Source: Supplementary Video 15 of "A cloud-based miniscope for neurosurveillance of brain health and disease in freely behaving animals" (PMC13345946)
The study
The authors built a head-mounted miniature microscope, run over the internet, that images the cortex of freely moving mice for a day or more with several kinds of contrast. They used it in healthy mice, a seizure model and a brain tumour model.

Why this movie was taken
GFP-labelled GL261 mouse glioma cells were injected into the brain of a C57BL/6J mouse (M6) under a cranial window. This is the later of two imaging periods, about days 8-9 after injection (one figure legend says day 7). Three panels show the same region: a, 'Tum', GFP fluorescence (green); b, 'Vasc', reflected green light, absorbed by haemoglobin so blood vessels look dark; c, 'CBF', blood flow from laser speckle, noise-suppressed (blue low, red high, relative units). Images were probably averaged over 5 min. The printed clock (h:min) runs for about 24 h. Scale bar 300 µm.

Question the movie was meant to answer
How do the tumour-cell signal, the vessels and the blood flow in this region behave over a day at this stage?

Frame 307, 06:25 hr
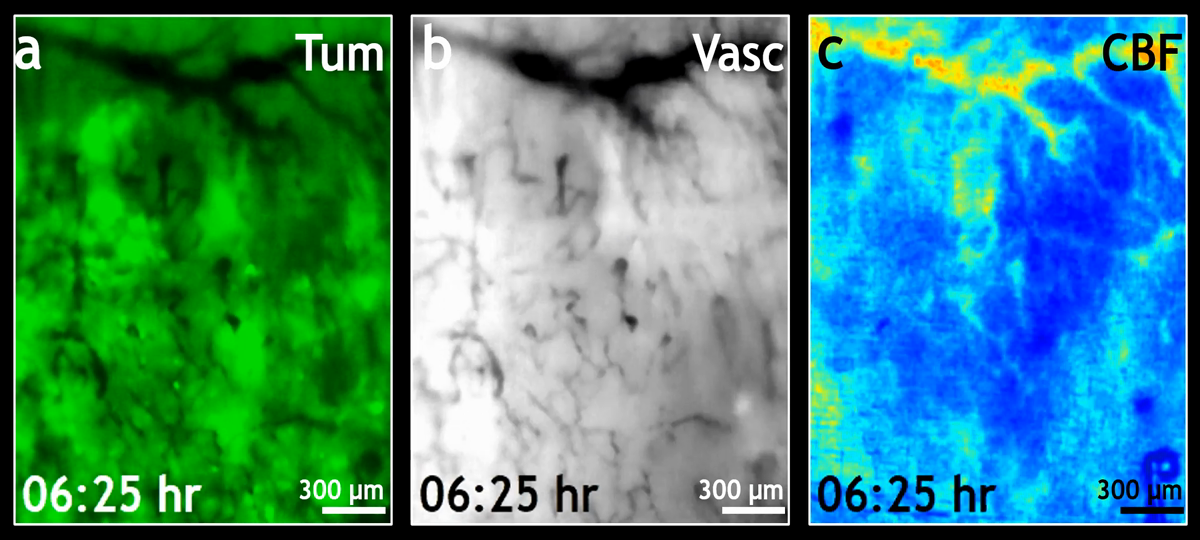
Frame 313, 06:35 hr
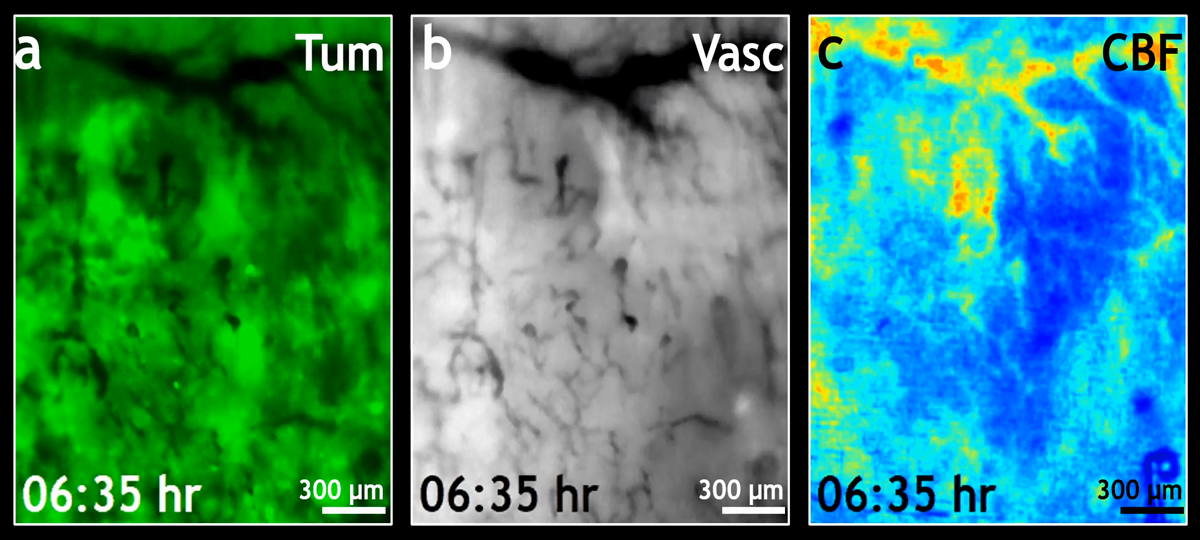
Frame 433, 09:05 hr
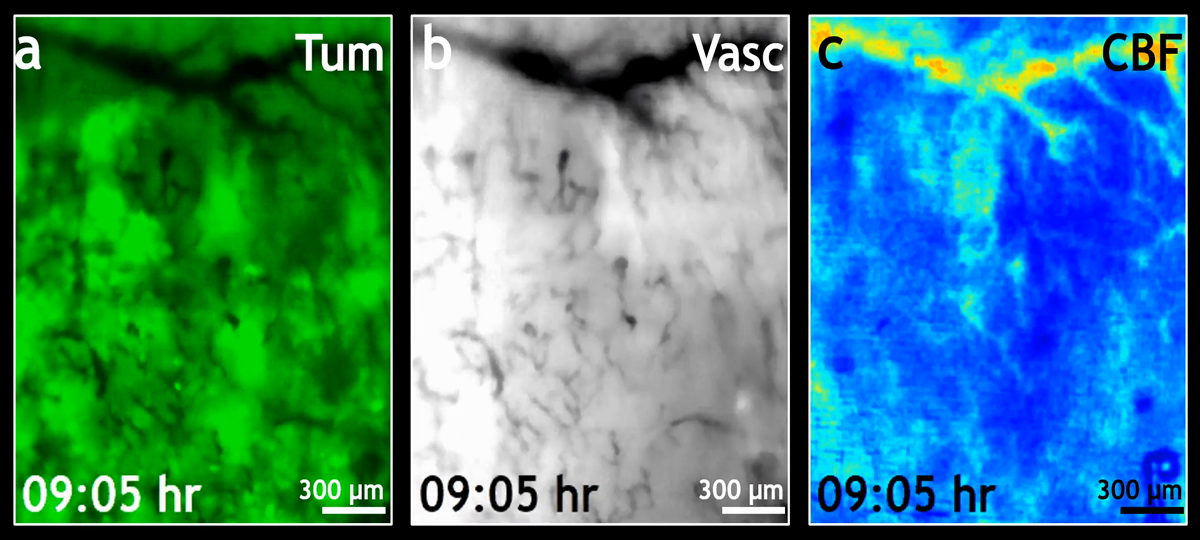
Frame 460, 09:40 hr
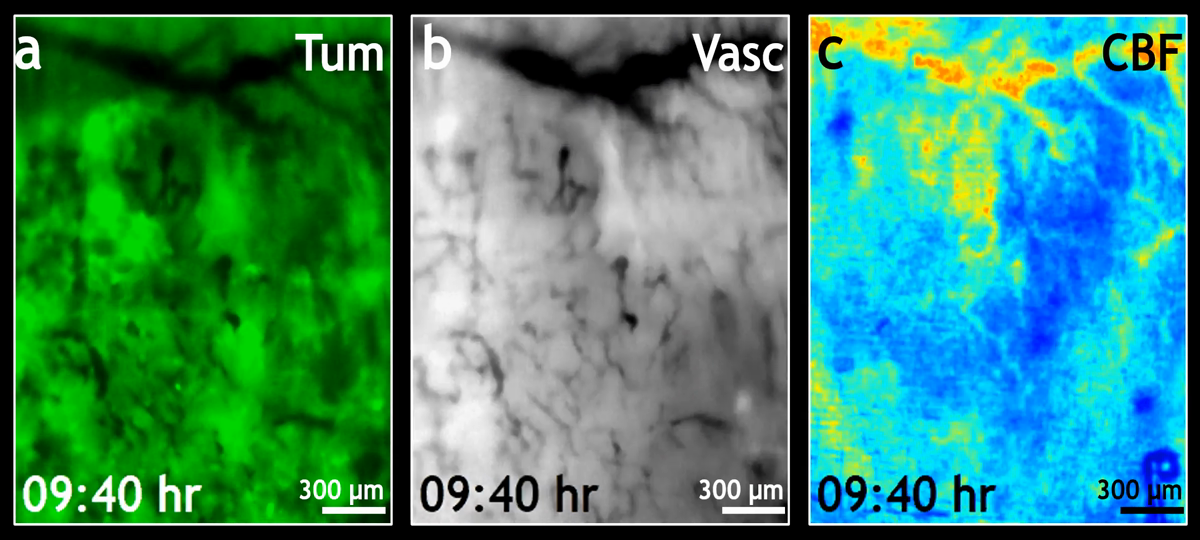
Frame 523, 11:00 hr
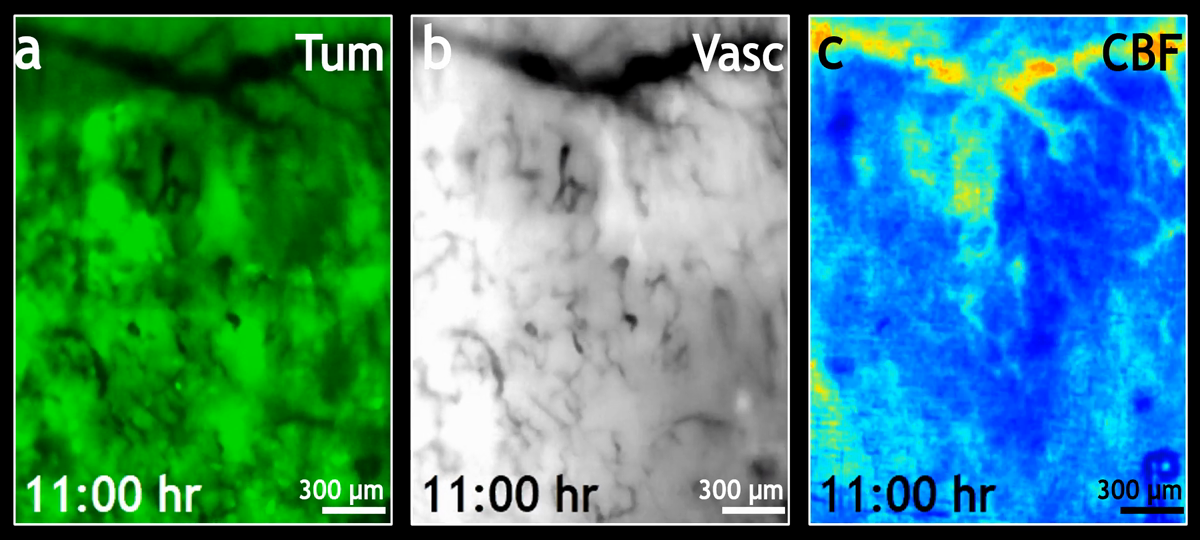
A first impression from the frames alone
A short isolated vessel segment is assembled limb by limb into a large looping vessel within about 12 hours. Frames: at 00:00 this vessel is one thin rod with a dark spot at its lower end. A diagonal limb shows by about 05:25, a triangular loop by 08:10-09:40, and an upper link near 11:25 that is continuous by 12:55. The limbs then thicken until the loop gap nearly closes at 16:35-17:05. The order (existing rod, lower limbs, upper link, then widening) looks like successive recruitment of connected channels rather than uniform dilation. Other work describes GL261 vessels as winding and poorly regulated. Inference: a connection opened and turned a minor segment into a tumour through-path, perhaps a draining or shunting vessel. Slow focus drift, tissue rising toward the focal plane or slight leakage could contribute, but nearby vessels fade over the same hours, so one simple focus change explains this poorly.

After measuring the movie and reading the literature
A tumour vessel changes shape within one day
In one mouse brain tumour, the image of one thin blood vessel turned step by step over about half a day into a thick, kinked vessel, but whether the vessel itself was rebuilt, swelled, or partly moved into view is untested.

What cannot be tested comes first. The movie has no depth, no dye and no raw intensities, so it cannot separate a vessel that changes from one that moves into view. The case is one vessel in one mouse, in the only late-stage movie.

The change in the image is real. A single thin rod gains a diagonal limb at about 3-5 h, a triangle by 8 h and a faint upper link at 11 h, and is a thick kinked shape by 15.7 h. Half-rise times are 6.7 h for the diagonal and 14.5 h for the upper link. The same shape appears as a shadow in the GFP panel, and the low-flow speckle map changes in the same places, though that map was smoothed with a reference.

The first reading needs correction. The vessel was not isolated: at 0-3 h it was one side of a perfused ring. Limbs were not simply added, because the rod's lower half and a loop below it faded. Gap closure partly follows behavioural state: dark area falls 13-29% when flow drops. Nothing traces a link to the large surface vessel.

Several measurements weaken a claim of growth. Rod width went 38, 47, 33, then 52 µm, a net gain of about three pixels. Limb flow peaked at 11.6 h and ended below its start (112, 166, 100), and its rise near 11 h was shared by the old right arm. The display is clipped at black.

For a real change stand the enlarged shape at rest, still about four times the early dark area at 22-24 h, and rod edges as steep as before. Steep darkening overlaps a long active, high-flow period, about 11.8-17.6 h, a single coincidence. The strongest rival is depth: the lens is fixed, the rod moved about 62 µm, a surface branch faded, and the upper link sharpened from a blur. I give real change about 0.5 and depth 0.35.

The same region at days 2-3 kept its pattern (tile correlation 0.87-0.96, against 0.19-0.81 here, lowest near this vessel).

Fig. 6e prints the change and the paper calls such vessels angiogenic, but I found no description or timing. The nearest opened paper saw new mother vessels over days. What is left as new is the hour-by-hour order in one vessel.

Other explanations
1. Channels already present, brought into view as the tumour shifts or bulges (0.35 as main cause). For: lens fixed and locked by hand; rod displaced about 62 µm; a pial branch and the lower loop fade while this vessel and its left neighbours darken; the upper link begins as a diffuse patch and sharpens (edge steepness 1.7 to 14.9), as coming into focus would give. Against: the rod's edges were equally steep throughout while it ended broader (clipped display); flow index changed at the same places.

2. Activity-driven dilation or blood volume alone (0.08). For: dark area falls 13-29% when flow drops; timing fits the long active bout; rod at high flow was 52 µm already at 6-8 h. Against: the diagonal appears at 3-5 h, before the bout; the new shape stays at rest.

3. Bleeding, clot or pooled blood (0.04). For: blunt dark body at 16-17 h. Against: high CBF index there at that time, vessel-like edges, narrowing later.

4. Display, registration or splice artefact (0.03). For: stretched, clipped display; non-rigid registration was an option. Against: three panels agree; gradual change, median consecutive pattern correlation 0.97; no consistent seam.

5. Sprouting and joining of new vessels (about 0.1, within the main explanation): no sprout tips resolved.

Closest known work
Nearest, PMC6327063 (opened): miniscope imaging of a GFP brain tumour in one freely moving animal over 16 days; new 'mother vessel' and sprouts seen by blood volume, flow following about two days later. Same: kind of instrument, contrasts, and vessel remodelling. Left as new here: a 5-min record of one vessel's limb order inside one day.

PMC5709745 (opened): GL261/CT2A two-photon; sprouting early, dilated tortuous vessels late, compared over weeks.

PMC3771993 (opened): glioblastoma two-photon; swollen, tortuous vessels over days to weeks.

PMC8669669 (opened): 33-h chick membrane imaging; flow paths enlarge within hours by merging. Embryo, not tumour; merging is not shown here.

PMC7947306 (opened): review; enlargement within hours has precedent, and fusion is reported mainly in embryos.

PMC8426228 (not opened; abstract opening only): window-chamber imaging of tumour vessels.

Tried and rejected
Apparent optical density as an absolute measure: rejected, display stretched and clipped. Half-depth width of the upper link before 11 h: measured a broad patch, not a vessel; its later edge width also wanders, 52 to 119 to 80 µm, so I do not use it as a diameter. 'Rod top' darkness with a fixed box: failed after 12 h because the rod moved out. First comparison with Video 14 was wrong because that movie drifts about 10 px; repeated with registration. Seam test: scattered weak rows only. Whole-field vessel darkness hardly changed (0.0729 vs 0.0739); upper-right region lost contrast, 0.062 to 0.042. The OCT angiography search gave mostly eye and skin papers. Tests that could not be run: depth-resolved angiography, refocusing, raw-intensity widths, dye leakage.

